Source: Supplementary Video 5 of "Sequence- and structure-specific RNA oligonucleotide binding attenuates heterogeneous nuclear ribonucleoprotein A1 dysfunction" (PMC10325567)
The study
The authors use light to control self-association of A1 in cultured human HEK293T cells, and test whether added RNAs, including short synthetic RNA oligonucleotides of differing reported affinity for A1, change how A1 behaves.

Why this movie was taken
It is the live-cell record for one treatment in a set that also includes untreated cells, a transfection-reagent control and other RNAs. Cells express OptoA1: wild-type A1 fused to the blue-light-responsive protein Cry2PHR and to mCherry. They were also transfected with MAX, the oligonucleotide with the highest reported affinity of the three used (probably 1.0 µM; the dose is not stated for the movie). The single greyscale panel shows mCherry, i.e. the tagged A1. Blue light (465 nm) was on throughout except for short pauses for imaging. Widefield fluorescence, 40x oil objective. Images were taken every 5 min; the file has 25 frames, with printed times from 0 to 240 min (about 10 min per frame if evenly spaced). Scale bar 10 µm.

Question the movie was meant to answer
Under blue light with this RNA present, does the distribution of tagged A1 in the cells change, and if so when, where and how?

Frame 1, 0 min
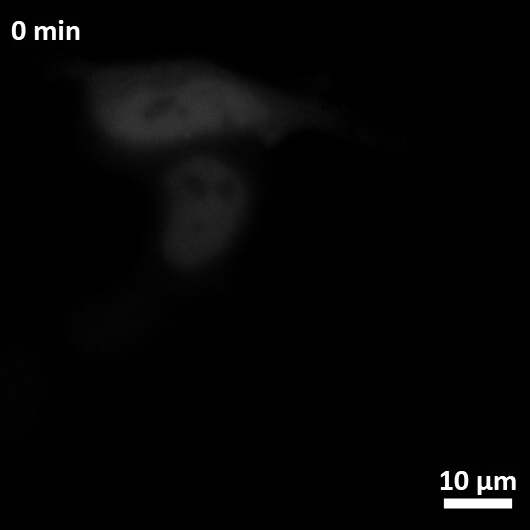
HnRNPA1 is a mainly nuclear RNA-binding protein that coats nascent transcripts, helps choose splice sites and shuttles to the cytoplasm with mRNA. Its folded RRMs grip RNA, while its low-complexity tail makes weak contacts with other copies, so it can condense when enough molecules are brought together. OptoA1 puts that step under light control: blue light makes Cry2PHR oligomerise, raising the local valence of A1, and mCherry reports where the protein goes. Bound RNA could oppose self-association by occupying A1 or shielding its contacts, or promote it by bridging molecules; MAX, the tightest reported binder, tests this.

At time zero OptoA1 is dispersed, with no clear clusters. In the central cell it fills an oval about 12 by 16 µm, which is the nucleus, and is depleted from two or three round areas, most likely nucleoli. The brighter neighbour also has a nucleolus-like void, but its signal continues into tapering processes, so some of its OptoA1 is cytoplasmic. That may reflect higher expression, since transfected cells vary; at least one other cell is barely detectable. Cells with more OptoA1 would be expected to cluster more readily. The unlabelled MAX cannot be seen, so its uptake is assumed.

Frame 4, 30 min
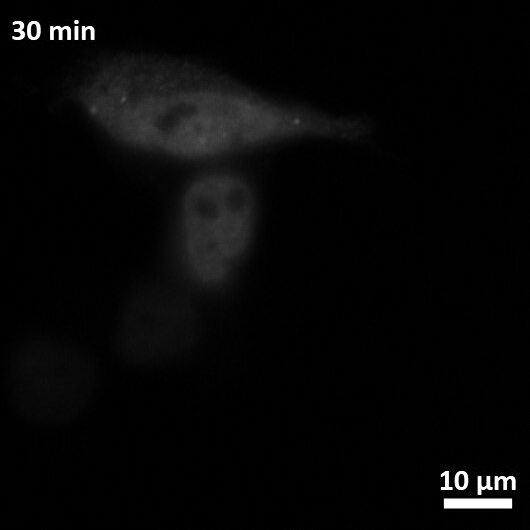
OptoA1 has begun to cluster, but only sparsely and in the brightest cell. At least three puncta, each about 1 µm or less, now stand out in its cytoplasm: two toward one end and one at the base of the tapering process. Faint specks precede them at 10 to 20 min, and the surrounding cytoplasm has turned grainy, so assembly looks gradual. Cry2 oligomerisation is probably bringing A1 tails together until small assemblies outgrow the dispersed pool; in earlier OptoA1 work, unlit cells formed no clusters (PMC7998649).

OptoA1 in the nuclei stays largely dispersed around the nucleoli, even though the nucleus of this cell holds more of it than the cytoplasm. Full-length OptoA1 also clustered only in the cytoplasm in that earlier work. Abundant nuclear RNA may keep it soluble, but this movie does not test that. The puncta may have formed on mRNA granules; MAX-carrying particles are not required, because untreated and reagent-only cells also form cytoplasmic specks at about this time.

The two dimmest cells are now clearly visible and unclustered. Signal rises in all cells, by about 40% in the central nucleus, perhaps through continued expression, though sharper focus probably contributes to the texture.

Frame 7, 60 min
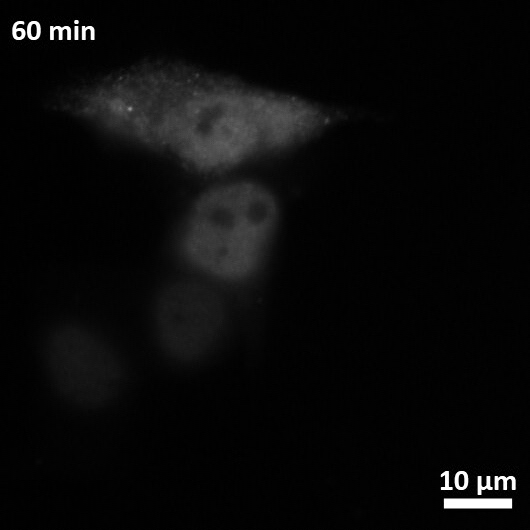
OptoA1 is still assembling in the cytoplasm of the brightest cell, mainly by forming more small clusters rather than by enlarging the first ones. Fine specks now dot its margins and a patch near one end, where the most conspicuous punctum remains under about 1 µm; a spot also persists near the base of the opposite process. Slow growth could mean that cytoplasmic crowding limits encounters between clusters, or that bound RNA, perhaps including MAX, caps their size. Small clusters are not inevitable at this time: the reagent-only movie already shows bodies about 2 to 3 µm long. Expression and cell state differ between those single fields, though, so MAX cannot yet be credited.

OptoA1 in the nuclei remains dispersed around clear nucleoli, although signal there has risen too. Concentration alone therefore seems not to decide where clusters form; compartment matters, consistent with nuclear RNA buffering.

The cells are also remodelling: the brightest cell has drawn in its broad process to a thin strand, and the central nucleus has rounded from about 11 by 17 to 14 by 15 µm. This is probably ordinary motility. A few faint specks beside that nucleus may be early cytoplasmic clusters or debris.

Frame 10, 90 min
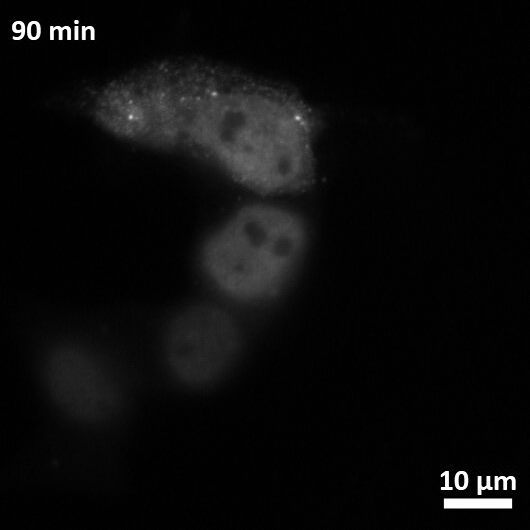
OptoA1 keeps assembling in the cytoplasm of the brightest cell, where fine specks become more numerous and three puncta now stand out: the persistent one in the patch far from the nucleus, one beside the nucleus and one at the opposite end. All remain about 1 µm or less. The last two dim and sharpen between 70 and 90 min, probably by shifting through focus, so their brightness is a poor measure of growth. The persistent punctum sits in a speck-rich haze, perhaps because clusters gather or are seeded there.

That cell is also changing shape. Its nucleus moves about 6 µm away from the persistent punctum, toward the end where the process has withdrawn to a faint strand, leaving cytoplasm mostly behind it. Cytoskeletal forces probably drive this; nothing ties it to clustering.

A second cell probably now has clusters too: from 70 min a few small, sharp specks lie in the very faint cytoplasm just outside the central nucleus. They are far fewer than in the brightest cell, as expected where little OptoA1 is cytoplasmic.

Nuclear OptoA1 remains dispersed around sharper nucleoli in both cells, which still supports compartment-specific solubility, although widefield haze could hide very small nuclear clusters. The dimmer cells show no clear clusters.

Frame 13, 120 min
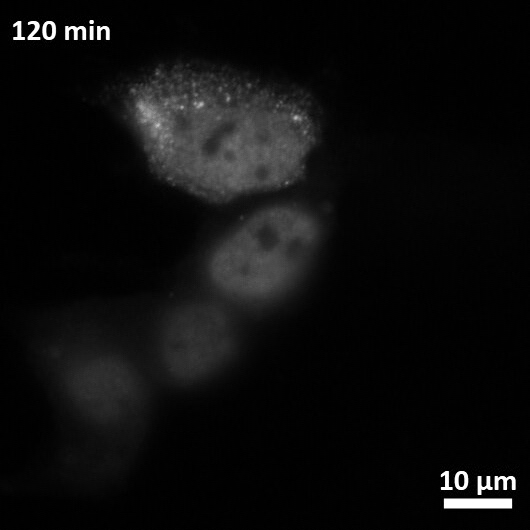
OptoA1 clusters in the brightest cell are now being gathered as much as made. As that cell draws in its tail, shortening from roughly 32 to 28 µm, the cytoplasm around the long-lived punctum is squeezed against the nucleus. The punctum stops standing out after 100 min, and by 120 min a dense band of specks occupies that flank. Retraction probably thickens and crowds the cytoplasm, so the extra signal there need not mean faster assembly. Still, specks have also become more distinct along the opposite, uncompressed margin, which suggests that clustering continues. Several puncta line the nuclear edge, yet none clearly exceeds about 1 µm: close packing has not produced large condensates, perhaps because the clusters are tethered or coated with RNA. In the untreated movie, bodies about 4 µm long have formed by this time, but in other cells with their own expression levels.

The nucleus has moved back about 3 µm, so this cell is shuttling back and forth rather than migrating steadily.

Nuclear OptoA1 stays dispersed around nucleoli even as both brighter nuclei deform, and a few specks persist in the faint cytoplasm beside the central nucleus. The dimmer cells show no lasting clusters. Their cytoplasmic signal is still below that of the brightest cell at 30 min, consistent with an expression threshold.

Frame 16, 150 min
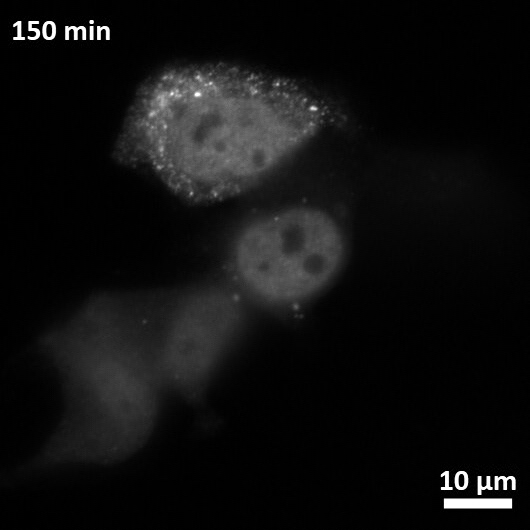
OptoA1 clustering in the central cell is becoming plainer. The few specks that have lain beside its nucleus since 70 min are joined by more at 130 to 150 min, including a sharp group just outside the nuclear edge. They sit in a thin sheet of faintly labelled cytoplasm, so they are probably clusters rather than debris. Cytoplasmic OptoA1 is sparse there, so any expression threshold must be low or slow to be reached; a lone speck near the dimmer cells is too little to judge.

In the brightest cell, OptoA1 clusters now form a sharper, nearly continuous rim around most of the nucleus. The compressed flank has spread again and its dense band has separated into distinct specks, so crowding did not merge them irreversibly. A streak about 3 µm long beside the nucleus becomes a beaded row, then leaves one bright punctum and scattered neighbours. Fusion, dispersal or movement through focus could explain this. Even the brightest puncta stay near 1 µm.

Nuclear OptoA1 remains dispersed in both cells, so compartment still matters more than abundance.

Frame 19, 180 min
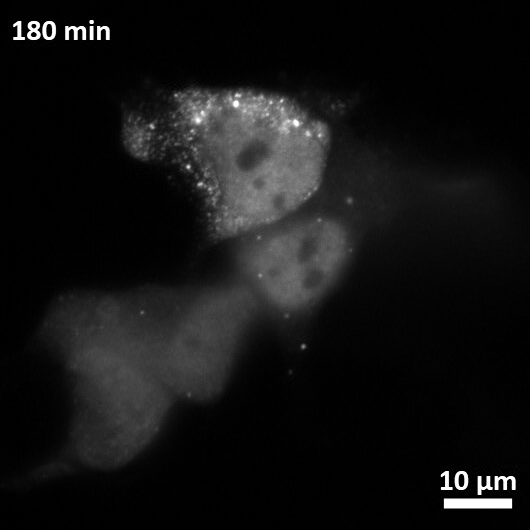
OptoA1 clusters in the brightest cell now follow its changing cytoplasm. The nucleus shifts about 5 µm, partly toward the central cell, leaving a speck-filled lobe joined by a thin, sparsely dotted stretch, probably because adhesion holds that end. Most clusters lie on the trailing and outer sides, with only a thin line on the side facing the neighbour. The earlier rim was therefore probably cytoplasm around the nucleus rather than clusters bound to its envelope.

The first clusters longer than 1 µm appear here: several bright puncta are elongated or paired at 160 to 170 min, about 1.4 to 1.7 µm long, and by 180 min they are more compact, at about 1.2 µm or less. This could be limited coalescence or reorientation, but 10-min sampling and focus cannot separate them.

The central cell's puncta are now more scattered, some several micrometres from its nucleus. In the dimmer cells, two or three specks are joined by fine ones along the margins by 180 min. Their cytoplasmic signal has more than doubled since 120 min and now matches or exceeds what the brightest cell had when it first clustered, so they may be reaching a clustering level rather than clustering at low OptoA1. Nuclear OptoA1 stays dispersed throughout.

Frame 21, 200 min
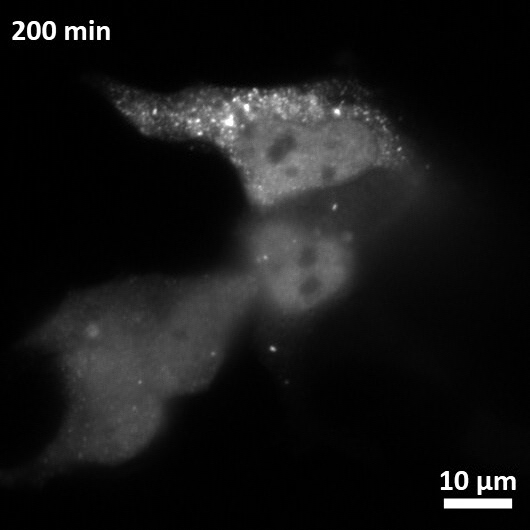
OptoA1 clustering in the dimmer cells is no longer rare: fine specks now dot their interiors and margins, and a punctum appears in one of them at 190 min. It becomes a broad, pale disc by 200 min, most likely through defocus rather than growth. The OptoA1 signal in their cytoplasm has roughly tripled since 120 min, so starting low seems to have delayed clustering rather than prevented it. Yet they hold fewer specks than the brightest cell did at a similar cytoplasmic signal at 60 min, so amount alone may not set cluster number; cell thickness and focus also affect this comparison.

The brightest cell stretches from about 31 to 45 µm, and its nucleus elongates to roughly 22 by 12 µm. Its cytoplasm refills the sparse stretch behind the nucleus as a tapering, speck-packed process, while clusters also extend around the opposite nuclear end. Clusters thus move with the cytoplasm. A group of puncta beside the nucleus tightens into an irregular patch about 1.5 µm across; crowding, overlap or partial fusion could explain it.

Nuclear OptoA1 stays dispersed around nucleoli. A few specks overlie the central nucleus, but widefield cannot separate them from cytoplasm above or below.

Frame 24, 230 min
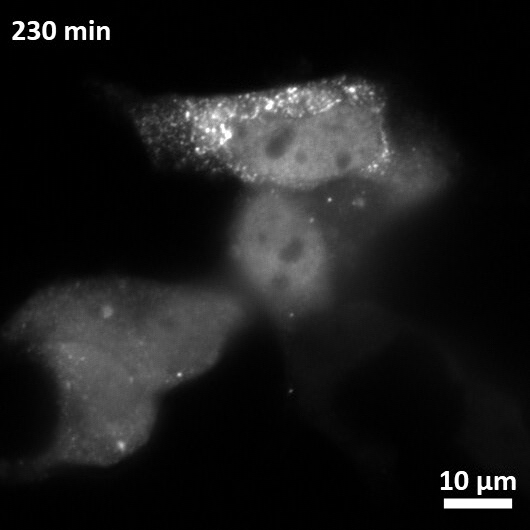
OptoA1 clusters in the brightest cell keep gathering without clearly coarsening. The roughly 1.5 µm patch beside its nucleus resolves by 220 min into several touching puncta, so it was probably a tight group rather than one fused condensate. Viscous or RNA-coated clusters would behave this way, though focus limits the reading. The tail blunts as its tip withdraws to a faint strand, and beaded rows of clusters line the nuclear edge. At the far nuclear end, a scattered zone narrows to a thin line, probably because cytoplasm is squeezed there. A smooth, cluster-poor lobe sharpens alongside from 210 min, on the side where a blurred, dim body had lain; it is probably a neighbour with less OptoA1 drawing in its edge.

Nuclear OptoA1 stays dispersed around nucleoli. The specks over the central nucleus are gone by 220 min while several persist outside it, favouring a cytoplasmic origin. The dimmer cells retain sparse specks, including a brighter punctum near one margin since 210 min. The pale disc in one of them is a sharp point at 220 min and a disc again at 230 min, as focus shifts would produce. Their cytoplasm now carries more OptoA1 signal than the brightest cell's did at 60 min, so low expression no longer explains why they hold fewer clusters; later loading, cell thickness or cell state may.

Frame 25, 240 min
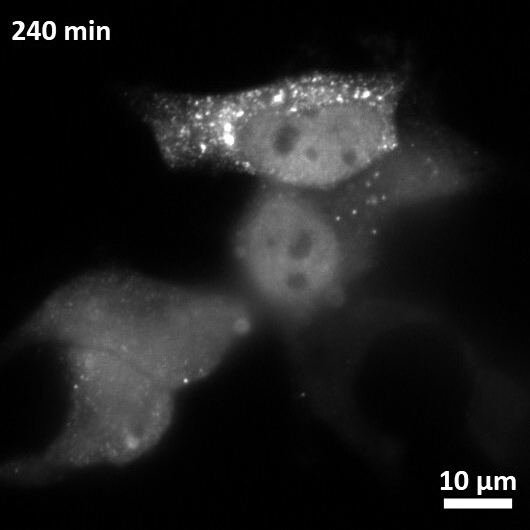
OptoA1 clusters in the brightest cell end small. The irregular group beside its nucleus becomes two compact, touching puncta, each about 1.2 to 1.5 µm, and the beaded rows along the nuclear edge give way to separate, rounder spots. Neighbours have probably partly fused or packed more tightly, but focus also shifts, the brightest spots are clipped and this is a single interval, so liquid-like merging is unproven. Most clusters remain below 1 µm.

In the thin cytoplasm beside the central nucleus, a few sharp puncta become about seven, and the smooth lobe now carries a few specks, which fits a separate neighbour rather than the brightest cell. Faint cell bodies have also become discernible beyond the central cell, almost free of specks, as continued expression would produce. Dimmer cells still hold only fine specks and a few sharper puncta.

Nuclear OptoA1 ends dispersed around nucleoli. Under blue light, then, A1 redistributes gradually from about 30 min, in the cytoplasm, earliest and most heavily in the cell that started with the most there. Untreated and reagent-only cells also cluster in the cytoplasm and spare the nuclei, but gather OptoA1 into fewer, larger bodies, roughly 2 to 5 µm long. MAX may limit that consolidation, but one small field per treatment cannot show it.

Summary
HnRNPA1 uses folded domains to bind RNA and a low-complexity tail to make weak contacts with other A1 copies. In OptoA1, blue light makes Cry2 oligomerise, bringing those tails together. At 0 min OptoA1 is dispersed, mostly in nuclei and excluded from nucleoli, with obvious cytoplasmic protein in the brightest cell. That cell forms its first clear cytoplasmic puncta by about 30 min, and specks multiply through 60 to 120 min. A few specks lie beside the central nucleus from about 70 min. By 150 min clusters crowd the brightest cell's perinuclear cytoplasm, and the dimmer cells show fine specks by 180 to 200 min. Clusters follow the cytoplasm as the brightest cell changes shape. Most stay below 1 µm; a few reach about 1.4 to 1.7 µm in length at 160 to 170 min, and 1.2 to 1.5 µm at 240 min, suggesting limited fusion or tighter packing. Nuclear OptoA1 stays dispersed throughout. Signal in the two brightest nuclei rises three- to fourfold, probably mainly from continued expression, although focus and cell shape contribute.

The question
Yes, tagged A1 changes from dispersed to clustered, gradually from about 30 min and in the cytoplasm. The cell with most cytoplasmic OptoA1 at the start clusters earliest and most heavily; the others do so later and sparsely. The 0, 60, 150 and 240 min frames show this, and the 200 min frame shows the spread to dimmer cells. Untreated and reagent-only movies show that MAX is not needed for any of this: their cells also form cytoplasmic specks from about 30 min and leave nuclei dispersed. The visible difference is in size. Their specks consolidate into bodies about 2 to 3 µm (reagent-only) or 3 to 5 µm (untreated) long, whereas the brightest cell here keeps many small ones. MAX may therefore limit consolidation rather than onset. This remains suggestive: each treatment is one small field, expression differs, uptake is unseen, and the MED and LOW oligonucleotide movies each contain both cells with large bodies and cells with only fine specks. Counts over many expression-matched cells are needed.

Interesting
1. Nuclear OptoA1 resists visible clustering despite signal comparable to or above the surrounding cytoplasm. Earlier work also found full-length OptoA1 clusters only in the cytoplasm, while the tail without its RNA-binding domains clustered with a half-time of 5 rather than 55 min and did not dissolve after light-off (PMC7998649). This fits RNA binding keeping A1 soluble, but that the key RNA is nuclear is a guess. The pattern is firm. Point mutants that cannot bind RNA, or acute nuclear RNA depletion, would test it, with confocal imaging to exclude tiny clusters.

2. OptoA1 clusters multiply far more than they enlarge, and touching puncta often remain distinct. They may be gel-like, RNA-coated or tethered. I am moderately sure of the pattern, less so of its cause, because focus shifts. OptoA1 clusters can contain the stress-granule proteins G3BP1 and TDP-43 after 120 min of light (PMC7998649); whether these small ones do is unknown. Faster confocal tracking, FRAP and co-staining would help.

3. In the dimmer cells, OptoA1 fills mainly nucleus-like ovals at 60 min but much of the cell by 150 to 240 min; in one, nuclear signal falls from about four times the cytoplasmic to near parity. By then their cytoplasm carries more signal than the brightest cell's did at 60 min, yet fewer specks, so amount alone does not predict clustering. Newly made protein may outpace import, or clustering may retain A1 in the cytoplasm. An untreated cell also ends with abundant cytoplasmic OptoA1, so MAX need not be the cause. Confidence is low, since thickness and focus could contribute. A nuclear marker, ratio measurements, dark controls and translation inhibition would separate these.

